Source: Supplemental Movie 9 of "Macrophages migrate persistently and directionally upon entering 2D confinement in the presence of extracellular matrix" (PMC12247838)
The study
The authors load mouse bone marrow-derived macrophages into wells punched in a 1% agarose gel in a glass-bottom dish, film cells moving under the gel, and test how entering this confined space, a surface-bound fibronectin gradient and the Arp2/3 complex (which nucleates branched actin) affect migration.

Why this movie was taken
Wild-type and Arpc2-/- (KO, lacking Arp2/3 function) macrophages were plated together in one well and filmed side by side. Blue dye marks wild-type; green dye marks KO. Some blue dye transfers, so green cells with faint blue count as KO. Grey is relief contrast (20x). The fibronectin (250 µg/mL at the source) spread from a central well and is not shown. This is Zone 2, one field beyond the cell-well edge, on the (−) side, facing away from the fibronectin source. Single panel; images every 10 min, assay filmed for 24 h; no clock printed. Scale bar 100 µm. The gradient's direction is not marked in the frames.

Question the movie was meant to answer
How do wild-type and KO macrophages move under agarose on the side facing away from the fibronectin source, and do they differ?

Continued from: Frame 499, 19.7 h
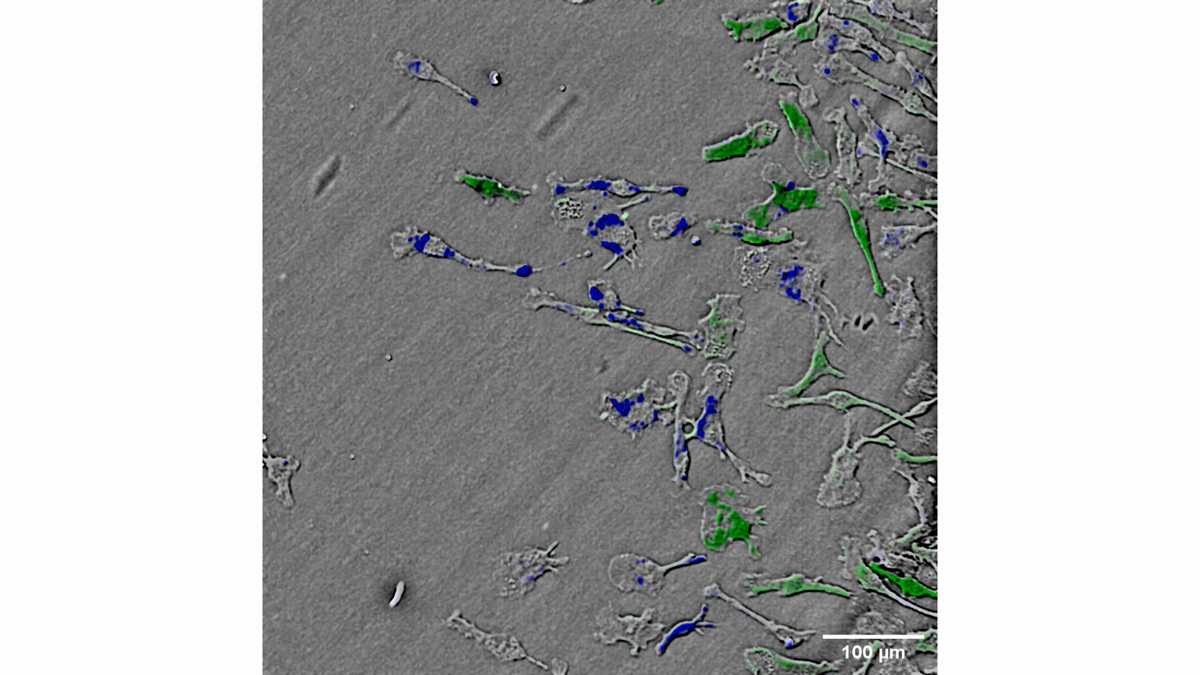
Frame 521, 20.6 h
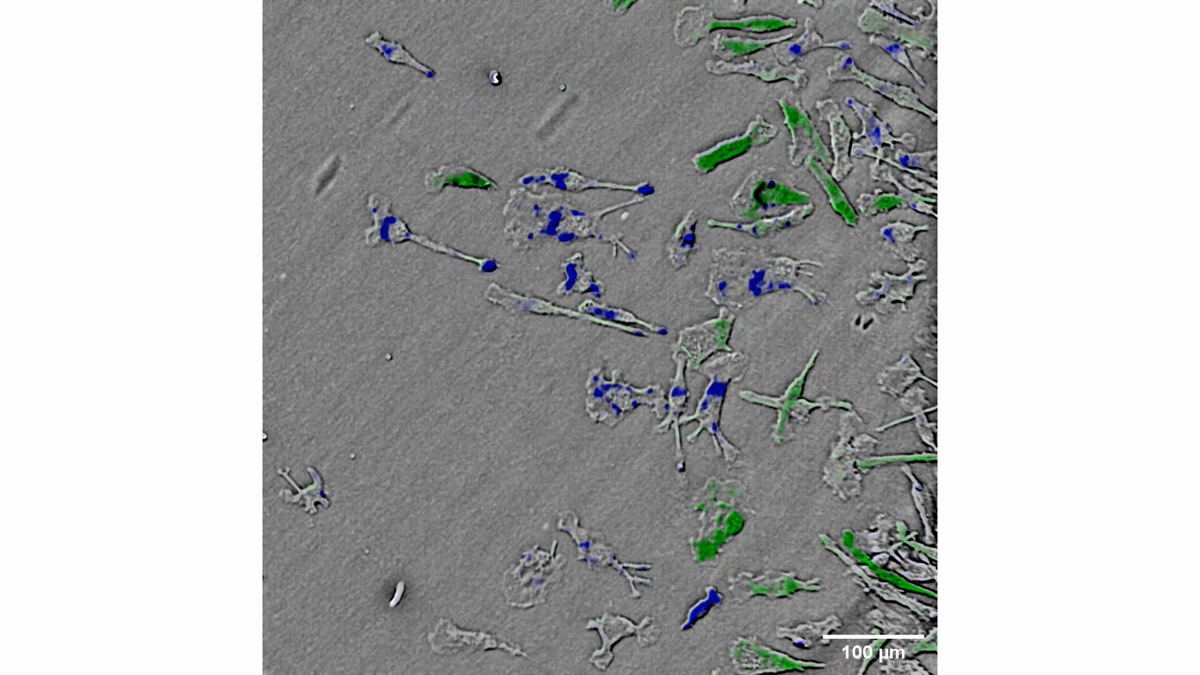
Front extension and rear release continue to carry both genotypes outward, but newly formed fronts often collapse. The leading KO cell pushes out a smooth, rounded, dye-poor front at 19.9-20.0 h, pulls its rear in, has lost most of that front by 20.2 h and regrows it by 20.6 h, netting about 30 µm. Such a front does not require Arp2/3; linear actin or pressure-driven protrusion could produce it, and confined neutrophil-like cells lacking Arp2/3 also make smooth fronts by blebbing (PMC6805013). The many-lobed wild-type cell and a wild-type cell nearer the lower margin also lose broad fronts between 20.0 and 20.2 h, so this instability is not unique to KO cells. Because all three collapse in the same ten-minute step, a shared disturbance cannot be excluded.

The two outermost labelled wild-type cells gain about 25 µm, while their rears move about 35-45 µm, consistent with contraction and tail release. A slender KO cell shortens similarly (rear about 55 µm, front 25-30) as another KO cell extends across it. Two wild-type cells behind the leaders spread wide lamellae outward. The wild-type cell that had crossed the field's far edge is back in view, with a small dye spot, and moves wellward, so reaching the edge did not mean continued outward travel.

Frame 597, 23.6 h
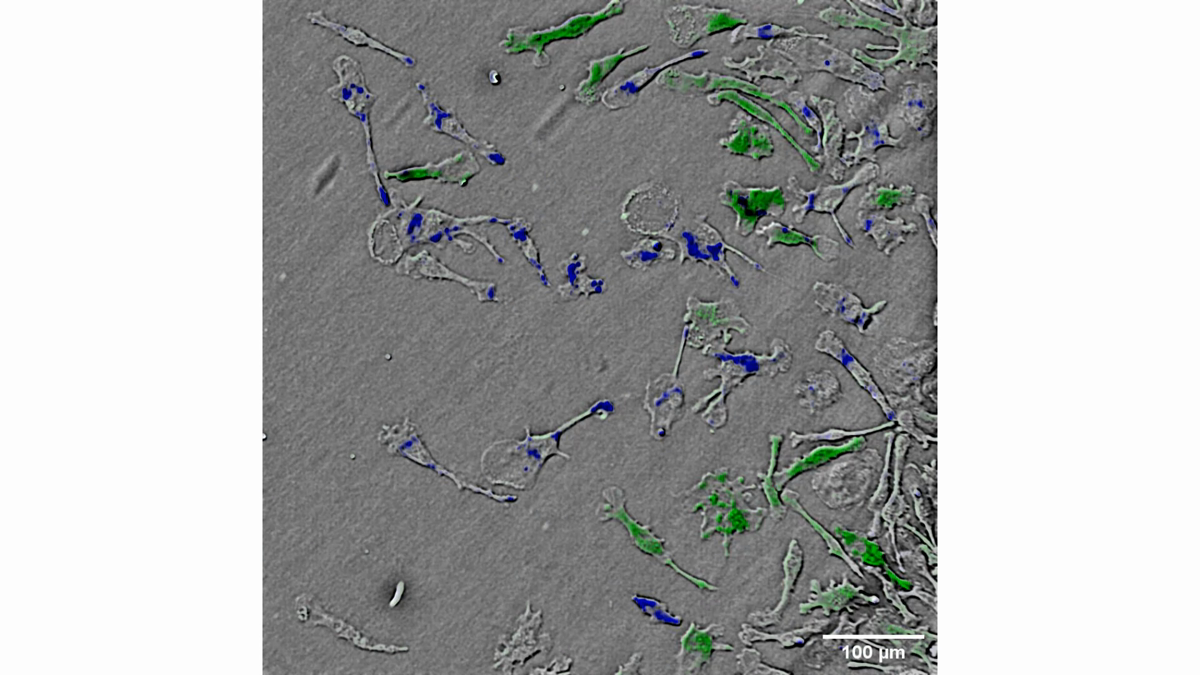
Both genotypes keep moving outward, and they still differ more in how often travel persists than in whether it is possible. A lower KO cell gains about 130 µm, with a late surge between 23.1 and 23.6 h, and another KO cell comes in from the upper edge and gains about 110 µm. The leading KO cell, however, slows to about 40 µm in three hours. Several KO cells churn in place: one spreads thinly by 22.6 h, contracts to a bar by 23.1 h and fringes again without net travel, as if protrusion and contraction were poorly coordinated.

The wild-type cell nearer the lower margin, whose front collapsed at 20.2 h, rebuilds it and gains about 180 µm. The many-lobed one gains about 100 µm after repolarising with a rounded front and long tail, consistent with one Arp2/3-driven front winning. The star-shaped wild-type cell instead makes no outward gain: it sways, spreads lobes along the margin and drifts slightly wellward. One outermost wild-type cell turns along the margin, so its persistence outlasts its outward direction. The far wild-type cell turns outward again and has left the field by 22.6 h, so its wellward return was temporary.

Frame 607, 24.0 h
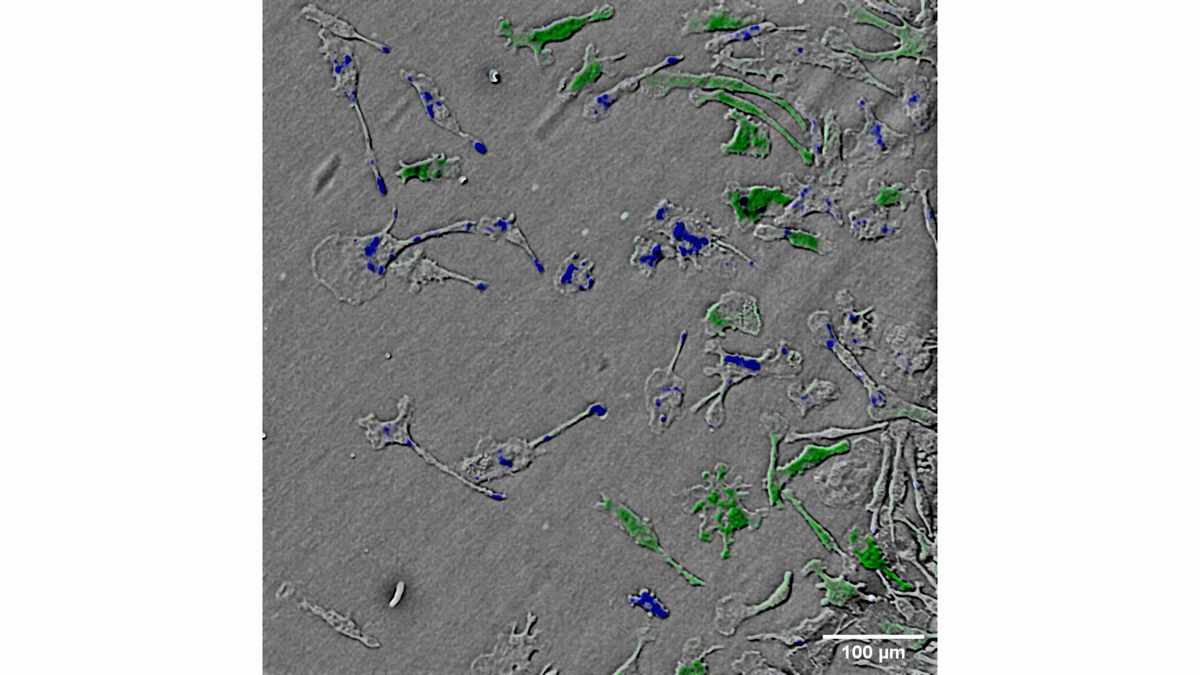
At the close, both genotypes still cycle through front extension and contraction, but not every cycle moves the cell. A broad wild-type cell just behind the outermost pair pushes its front out about 55 µm, first as a smooth lobe and then as a broad, thin, faintly textured sheet. Some 40 µm of that comes in one ten-minute step, about 4 µm/min, far faster than cells travel here. Its dye-filled body follows by about 40 µm while a long tail lags. This fits a pressure-driven lobe that Arp2/3-built actin then fills, though neither is labelled and fast lamellipodial growth would look the same at this interval. Nearer the well, another wild-type cell's rounded lobe, about 50 µm across at 23.6 h, has collapsed by 23.8 h, so such lobes need not become lasting fronts.

The leading KO cell withdraws its front by 23.8 h, then draws in its rear, so contraction centres it without outward gain. Nearer the well, one KO cell rounds its ragged edge into a broad fan, so Arp2/3 is not needed for that shape, while the star-shaped KO cell stays fringed in place.

Overall, both genotypes can invade outward on this side; wild-type cells enter earlier and lie deeper at the end. This field alone cannot show whether fibronectin guides either.

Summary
Macrophages entering under agarose must wedge between gel and glass, extend a front, grip and release their rear. Wild-type cells can build fronts from Arp2/3-branched actin; KO cells must use other means, probably linear actin, contractility or pressure. Confined neutrophil-like cells lacking Arp2/3 also regain polarity and movement through blebs (PMC6805013). The zone is empty at 0 h. Clearly labelled wild-type cells enter from about 3.6 h; the first KO cell reaches the margin at about 5.2 h and is inside by 6.1 h. At 9.2 h the outermost wild-type cell is about 330 µm in, while KO cells stay within about 100 µm of the margin. By 13.6 h the outermost wild-type cell is about 530 µm in, against 180 µm for KO cells; it loses visible dye but can be followed across the field's edge at about 18.5 h. Some KO cells then travel persistently: the leader reaches about 475 µm by 19.7 h, near its labelled wild-type neighbours, then slows. Both genotypes extend, stall, turn and shorten; long tails suggest that rear release can lag. At 24.0 h both are spread through the zone, but several KO cells churn in place. Some wild-type stalls resolve when one front wins.

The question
Partly answered. Both genotypes migrate outward on the side facing away from the fibronectin source, so Arp2/3 is not essential for entry or travel. Wild-type cells arrive about two hours earlier and lie deeper: dye-labelled wild-type signal sits at a median of roughly 330 µm from the margin at 24.0 h, against roughly 190 µm for KO. The best cells are closer than that. The KO leader averages about 0.9 µm/min outward from its entry at 11.1 h to 19.7 h, against about 1.0 µm/min for the outermost wild-type cell from 5.2 to 13.6 h, so late entry explains most of its lag. It is about 530 µm in at 24.0 h; the outermost clearly labelled wild-type cell is then about 620 µm in, and another had already left the field. Most other KO cells turn, hover or churn, so persistence probably differs more than top speed. In the study's companion movie of the side facing the source, wild-type cells also enter first and lie deeper (median roughly 310 against 130 µm at 24 h), so the difference is not special to this side. One field per side, unknown starting numbers, fading dye and cells leaving the field prevent a firm test of persistence or fibronectin guidance.

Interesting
1. Smooth, rounded lobes up to 50-70 µm across appear and vanish or become textured sheets within about ten minutes in wild-type cells (10.4, 23.6-24.0 h), and a KO cell forms a smaller smooth front at 19.9-20.0 h. Pressure may start fronts that actin later stabilises. A companion movie at 10-second intervals shows a KO cell blebbing in this assay, but with blebs of only several µm. Low to moderate confidence. Test: image F-actin and membrane at second-scale intervals, inhibiting myosin or altering gel stiffness.

2. One KO cell repeatedly spreads, contracts and fringes without net travel (19.7-24.0 h), and another stays fringed in place. Competing protrusions may fail to resolve without Arp2/3; a second companion movie shows a KO cell with many branched, filopodia-tipped arms at once. The behaviour is clear, the cause uncertain; a wild-type cell also sprouts many lobes but recovers, and a star-shaped one ends without outward gain. Test: track many cells with Rac and RhoA reporters, and re-express Arpc2.

3. Wild-type dye often sits in discrete patches, including tail tips (19.7 and 24.0 h), while KO dye looks more even. Organelles or vesicles may collect at the rear, perhaps as contraction squeezes contents into tails. The pattern is fairly clear, but its genotype link is weak because the dyes differ, and one wild-type cell near the lower margin is evenly filled (17-24 h). Test: swap dyes and label lysosomes and myosin.

